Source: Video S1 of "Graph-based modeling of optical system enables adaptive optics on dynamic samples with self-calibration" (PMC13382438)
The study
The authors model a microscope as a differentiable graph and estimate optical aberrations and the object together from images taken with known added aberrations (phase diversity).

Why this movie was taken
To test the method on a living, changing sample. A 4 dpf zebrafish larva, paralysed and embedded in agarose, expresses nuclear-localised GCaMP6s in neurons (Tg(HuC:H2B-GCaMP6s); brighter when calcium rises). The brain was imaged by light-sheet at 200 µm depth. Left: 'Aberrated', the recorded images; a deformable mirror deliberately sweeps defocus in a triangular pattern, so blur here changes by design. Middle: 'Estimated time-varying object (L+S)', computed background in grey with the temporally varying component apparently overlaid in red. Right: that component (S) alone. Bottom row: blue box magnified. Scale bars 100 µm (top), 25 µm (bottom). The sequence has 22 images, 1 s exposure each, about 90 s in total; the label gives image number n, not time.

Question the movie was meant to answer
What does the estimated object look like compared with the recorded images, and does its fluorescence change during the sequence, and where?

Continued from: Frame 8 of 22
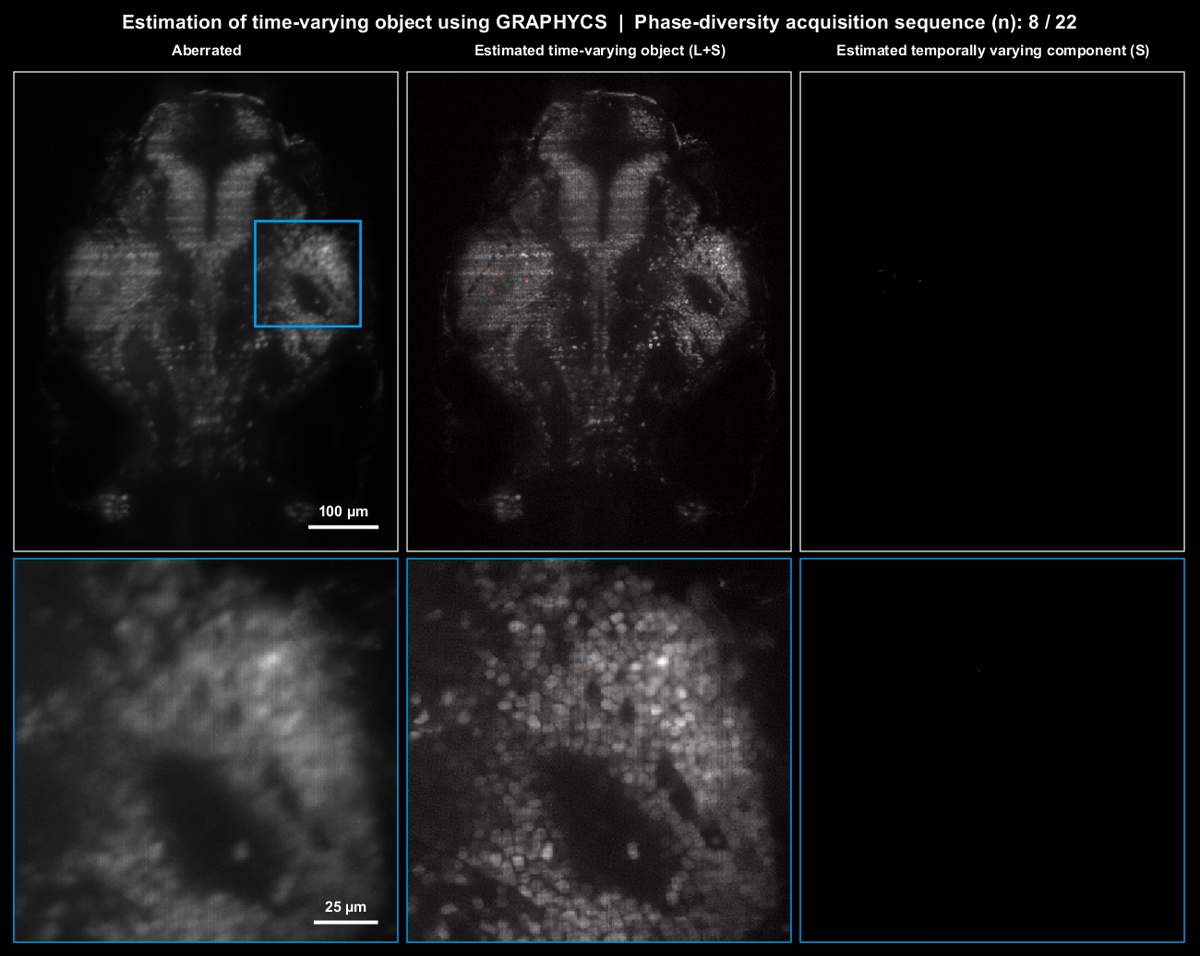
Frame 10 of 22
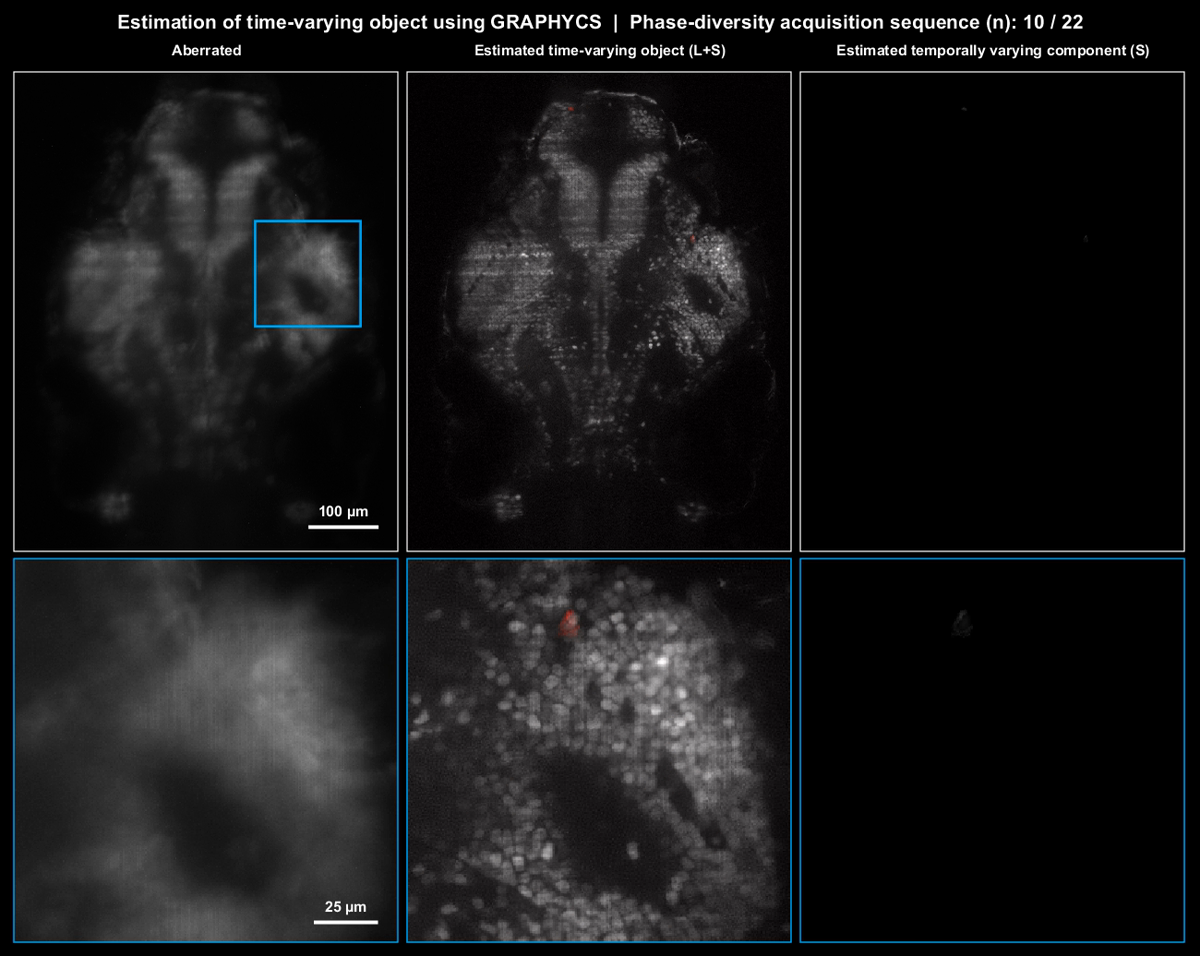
The headward neurons probably continue to quieten over these roughly 8 s. The blurred bright patch that marked the chain's brightest nucleus weakens at image 9 and is lost in the general haze at image 10, although the deepening blur hides how far its calcium has fallen. The estimate cannot settle this, because its background is the same in every image and shows the same headward nuclei bright whatever they do.

S is empty one image after the last note, then returns as a compact patch at the headward, inner edge of the boxed lobe's dense cell group, with a tiny spot in the forebrain. The patch spans about two nuclei. The recording has no resolved nucleus there but does show a faint local brightening beyond what blurring of the steady background would give. One neuron or two neighbours may therefore have fired briefly, and their apparent size and outline are set by the strong defocus rather than by the cells.

No other part of the boxed lobe gains S, so any response is small compared with the recruitment at image 7. Activity in this lobe has probably passed from a broad group to isolated cells.

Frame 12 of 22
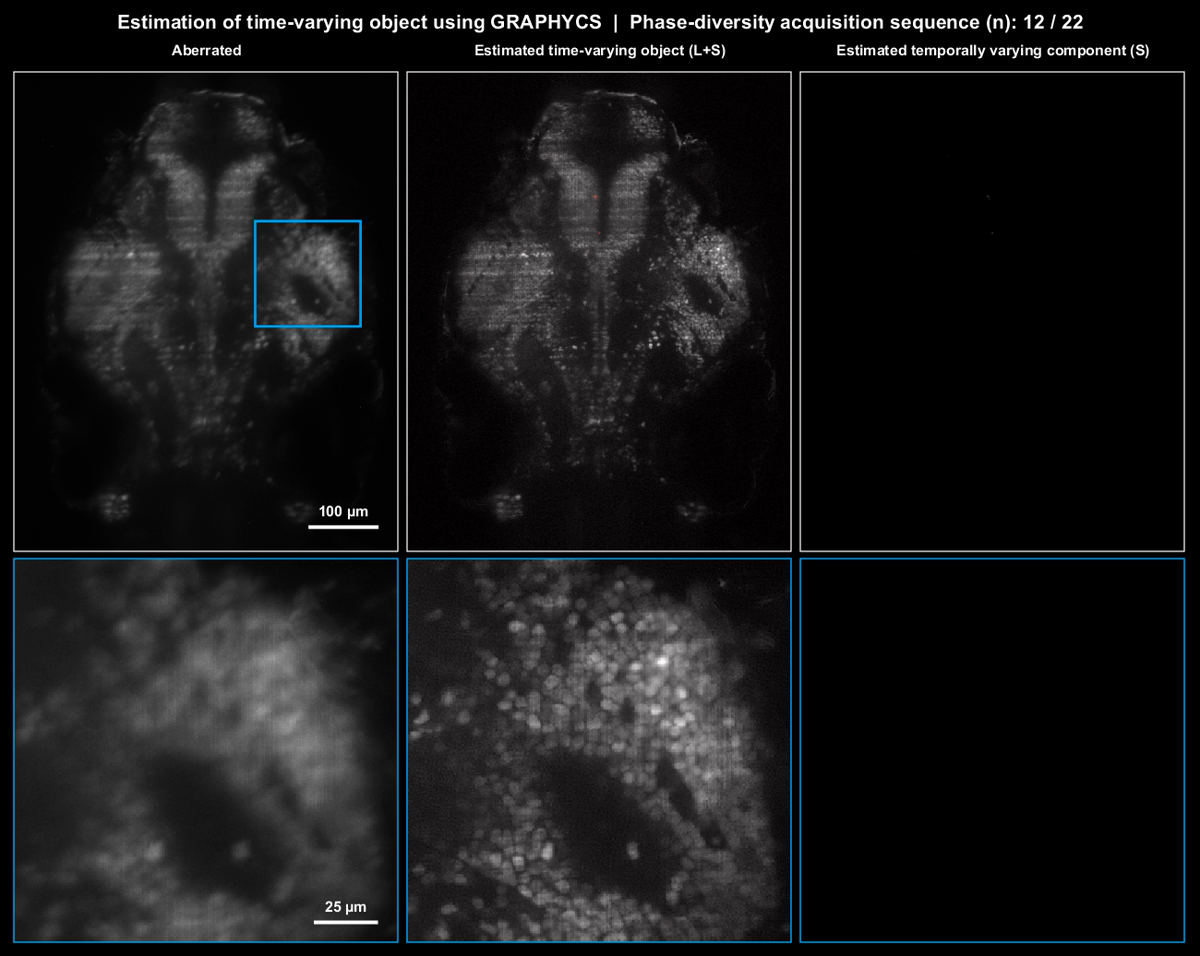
The headward neurons have quietened over these roughly 8 s. Image 12 returns to the focus of image 8, and at that focus the chain's brightest nucleus is about a quarter dimmer in the recording and the neuron at the headward edge about a fifth dimmer, while most nuclei change by only a few per cent. This fits calcium leaving the nuclei after firing slows. The estimate still shows those nuclei bright because its background does not change between images, so it misses the decline.

In the boxed lobe, S shrinks to one faint spot and then disappears. The spot lies on a nucleus that responded strongly at image 7 and is slightly brighter in the recording than at image 9, taken at the same focus, so a small renewed rise is possible. The patch from image 10 is gone after one image, as a brief response would be.

In the opposite lobe, S flashes once beside neurons that are bright throughout. The recording there is about 20% brighter at image 12 than at image 8, so a brief calcium rise is likelier than a fitting error. Near the midline, at the tailward end of the medial cell masses, one S speck appears where the recording has brightened by about a quarter, so a neuron there probably begins to respond.

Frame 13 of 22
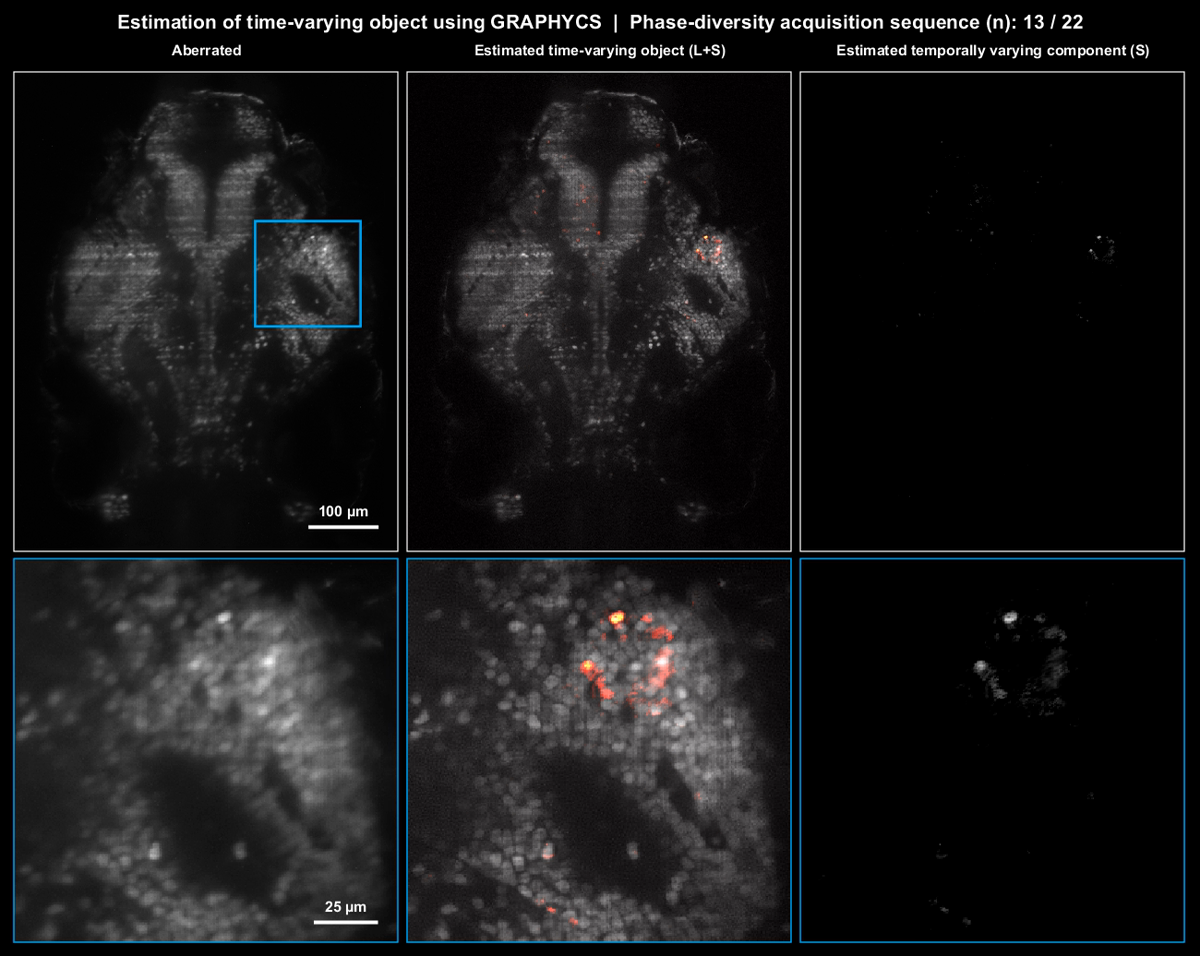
A neuron at the headward edge of the boxed lobe has fired again. Its nucleus gains strong S and becomes one of the brightest in the recording, about 50% brighter than at image 1 and 18% brighter than at image 7, which share this focus. Because it had dimmed between images 8 and 12, this is a renewed calcium rise and not a response persisting from image 7.

A second nucleus on the inner side carries similarly strong S. It is less distinct in the recording but about 30% brighter than at image 1, though weaker than at image 7, so it has probably responded too. Weaker S forms an irregular ring about 35 µm across, sparing the nuclei inside. Several nuclei on the ring exceed their brightness at both earlier images, so neighbours were probably recruited together; the smeared outer arc spreads beyond nuclei and may still include some fitting error.

The steadily bright nucleus stands out again, close to its level at images 1 and 7, after its decline by image 12, so it has probably fired again as well. Faint S along the edge of a cell beside the neuropil accompanies a recorded rise of about 15% over image 7, which suggests a weak response. One midline cell keeps its S and is now about 40% brighter than at image 7.

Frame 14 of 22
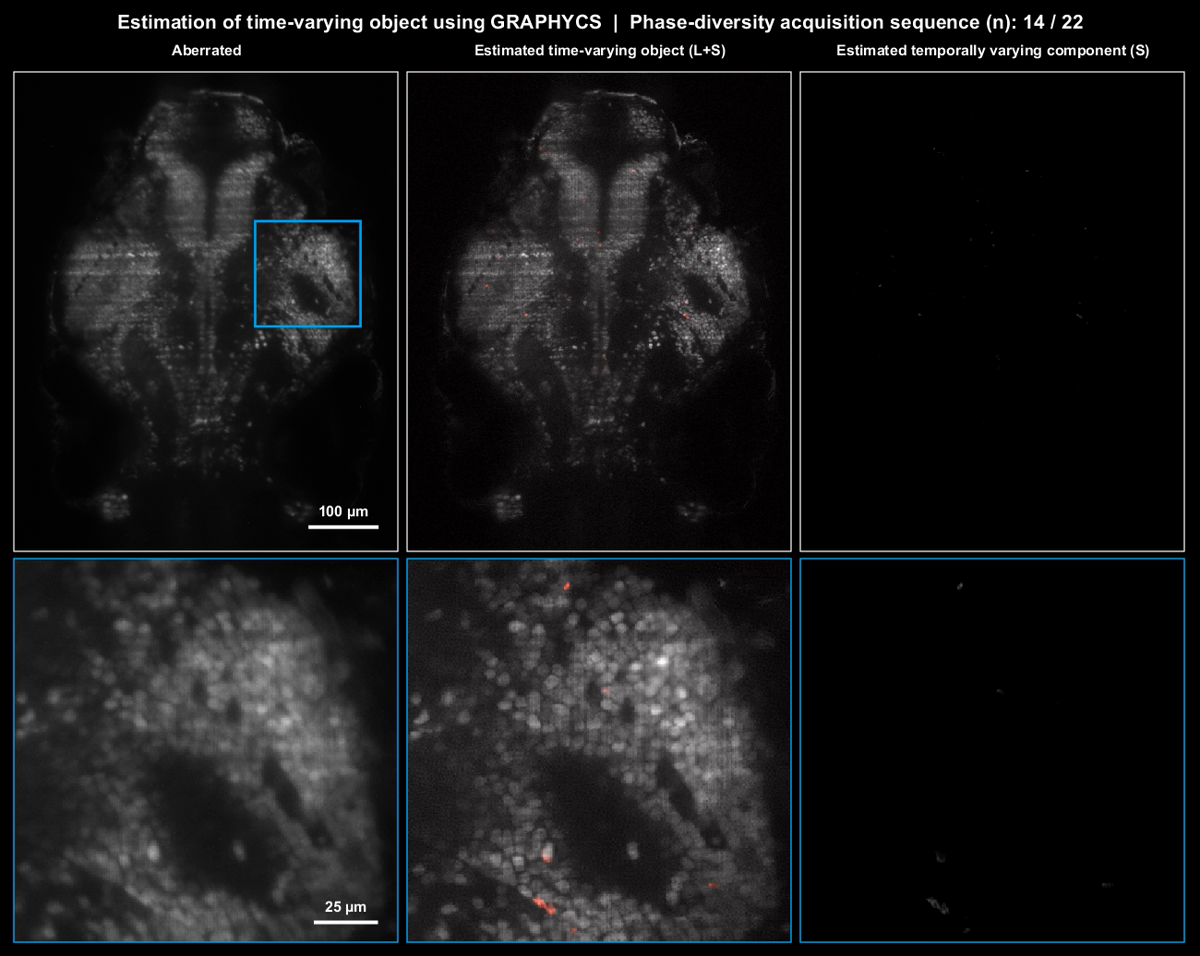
The headward neurons have lost most of their calcium signal within about 4 s. The neuron at the headward edge no longer stands out in the recording, and its S is gone along with the whole ring. Image 14 has the same focus as images 2 and 6, when this cluster was bright. The steadily bright nucleus is now about a third dimmer than in either of them, and the headward-edge neuron is also dimmer. Defocus cannot account for that, so these cells are probably returning toward rest, with any remnant too weak for S.

The same comparison shows that headward S does not simply follow the imposed sweep: at matched focus it is strong in images 2 and 6 and absent now.

Near the tailward inner neuropil, an elongated S patch grows where there were faint spots. It covers two adjacent spots that are about 15–25% brighter in the recording than at images 2 and 6, so neighbouring neurons there are probably active. The cell beside the neuropil, with S along its edge for a second image, is about 30% brighter than at image 6, which also favours a real response. Activity has therefore probably shifted from the headward cluster to a few cells on the tailward side of the neuropil.

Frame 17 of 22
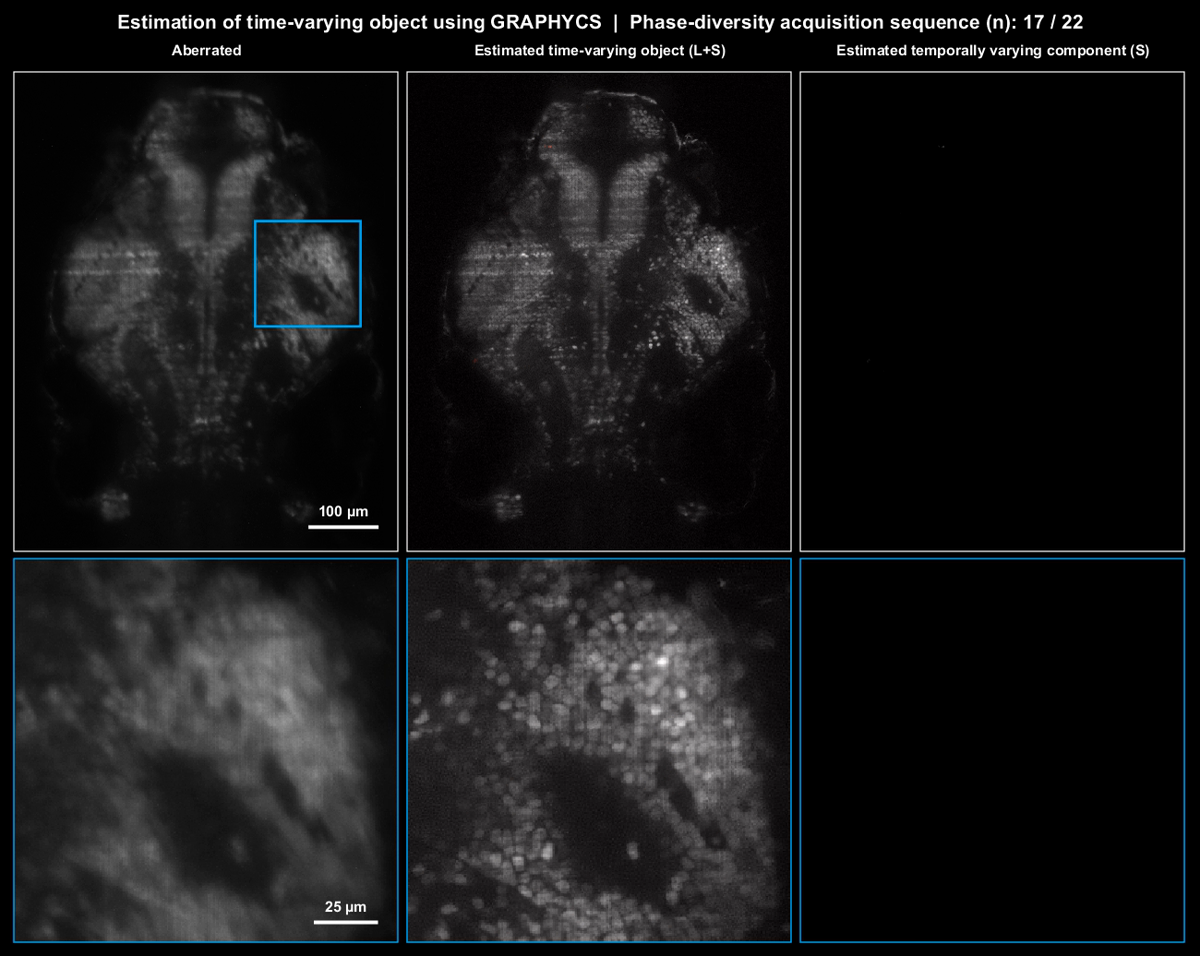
The neurons show no clear new calcium response in the boxed lobe over these roughly 12 s, and here the recording does support quiet. Images 15 and 17 share the focus of images 3 and 5, and image 16 that of image 4, when the headward cluster was active. At each matched focus the steadily bright nucleus is now about 30–40% dimmer. The lack of S therefore reflects lower fluorescence as well as blur.

S shrinks to a faint speck beside the tailward inner neuropil, then vanishes from the boxed lobe, while the recording blurs to its worst at image 16 and partly recovers by 17. The paired spots of the elongated patch are still brighter at image 15 than at image 5, by about 15–25%, and return to baseline by 16–17. A fade over about 8 s suits nuclear calcium draining after a burst.

The headward nuclei keep the same pattern in the estimate because its background is unchanged from image to image; this says nothing about their resting calcium. In the recording, the isolated neuron in the neuropil stays faintly detectable because its surroundings contain little nuclear reporter, while the crowded headward nuclei merge. Outside the box, a single forebrain spot gains S at image 17, too isolated to interpret.

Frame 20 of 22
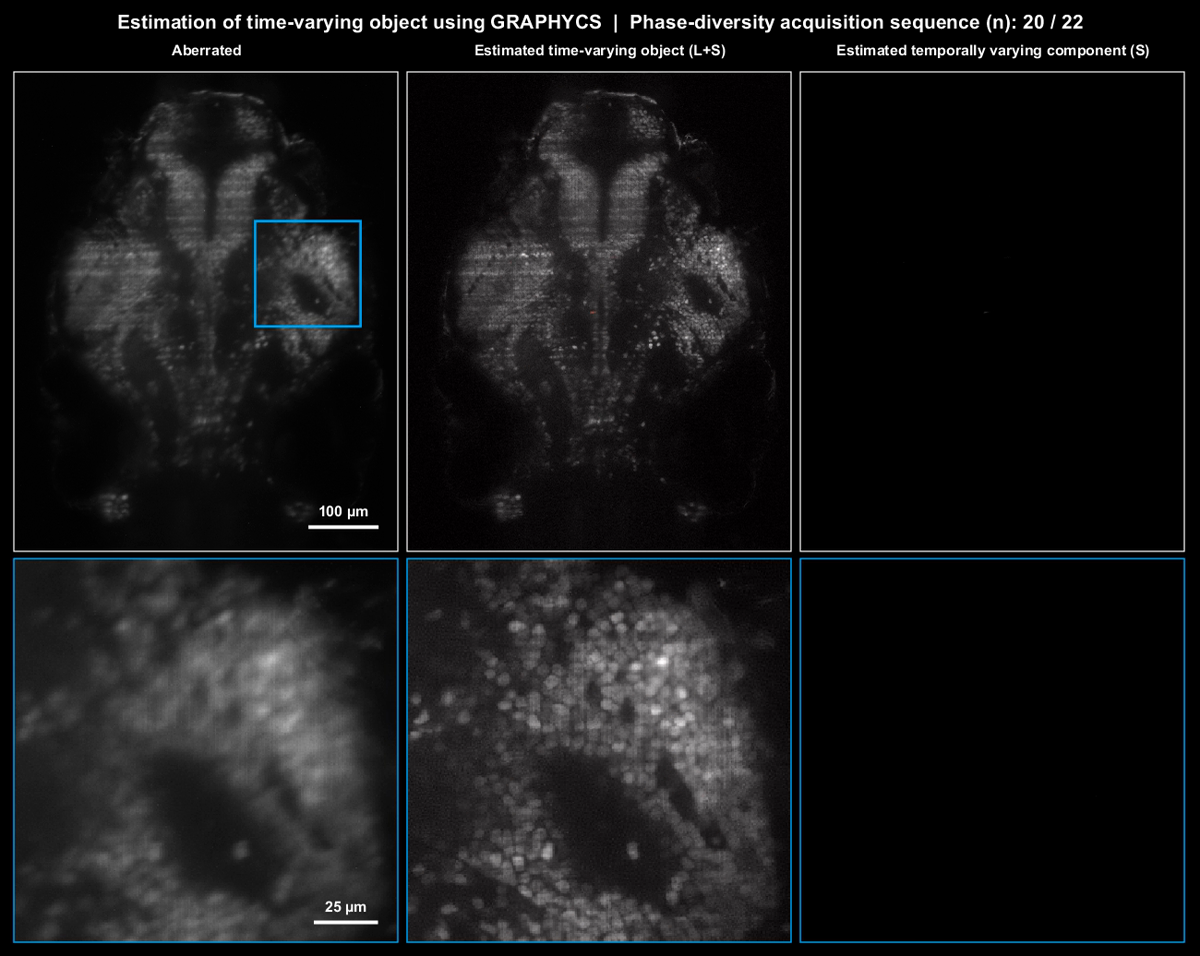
The headward neurons stay quiet at first and then probably begin a small new response. Image 19 has the focus of image 13. The neuron at the headward edge has since lost over half its recorded brightness and the steadily bright nucleus over a third, and the group carries almost no S. The signal at image 13 was therefore calcium, not an effect of passing through focus.

At image 20 the steadily bright nucleus and its neighbours stand out as a blurred patch, without S. At the same focus in image 12 they were dimmer: the bright nucleus has risen by about 25% and the headward-edge neuron by about 40%, while most nuclei are only about 5% brighter. They are near their level at image 8, just after the large recruitment. A modest calcium rise that S missed is the likeliest reading.

At the outer edge of the slit beside the neuropil, one nucleus-sized S spot appears at image 19, where the recording is about 10–25% brighter than in earlier images at this focus. That neuron was probably active, but S vanishes by the next, blurrier image. One cell near the midline gains S briefly at image 18 and is about 30% brighter than at image 14; other midline specks are too faint to call.

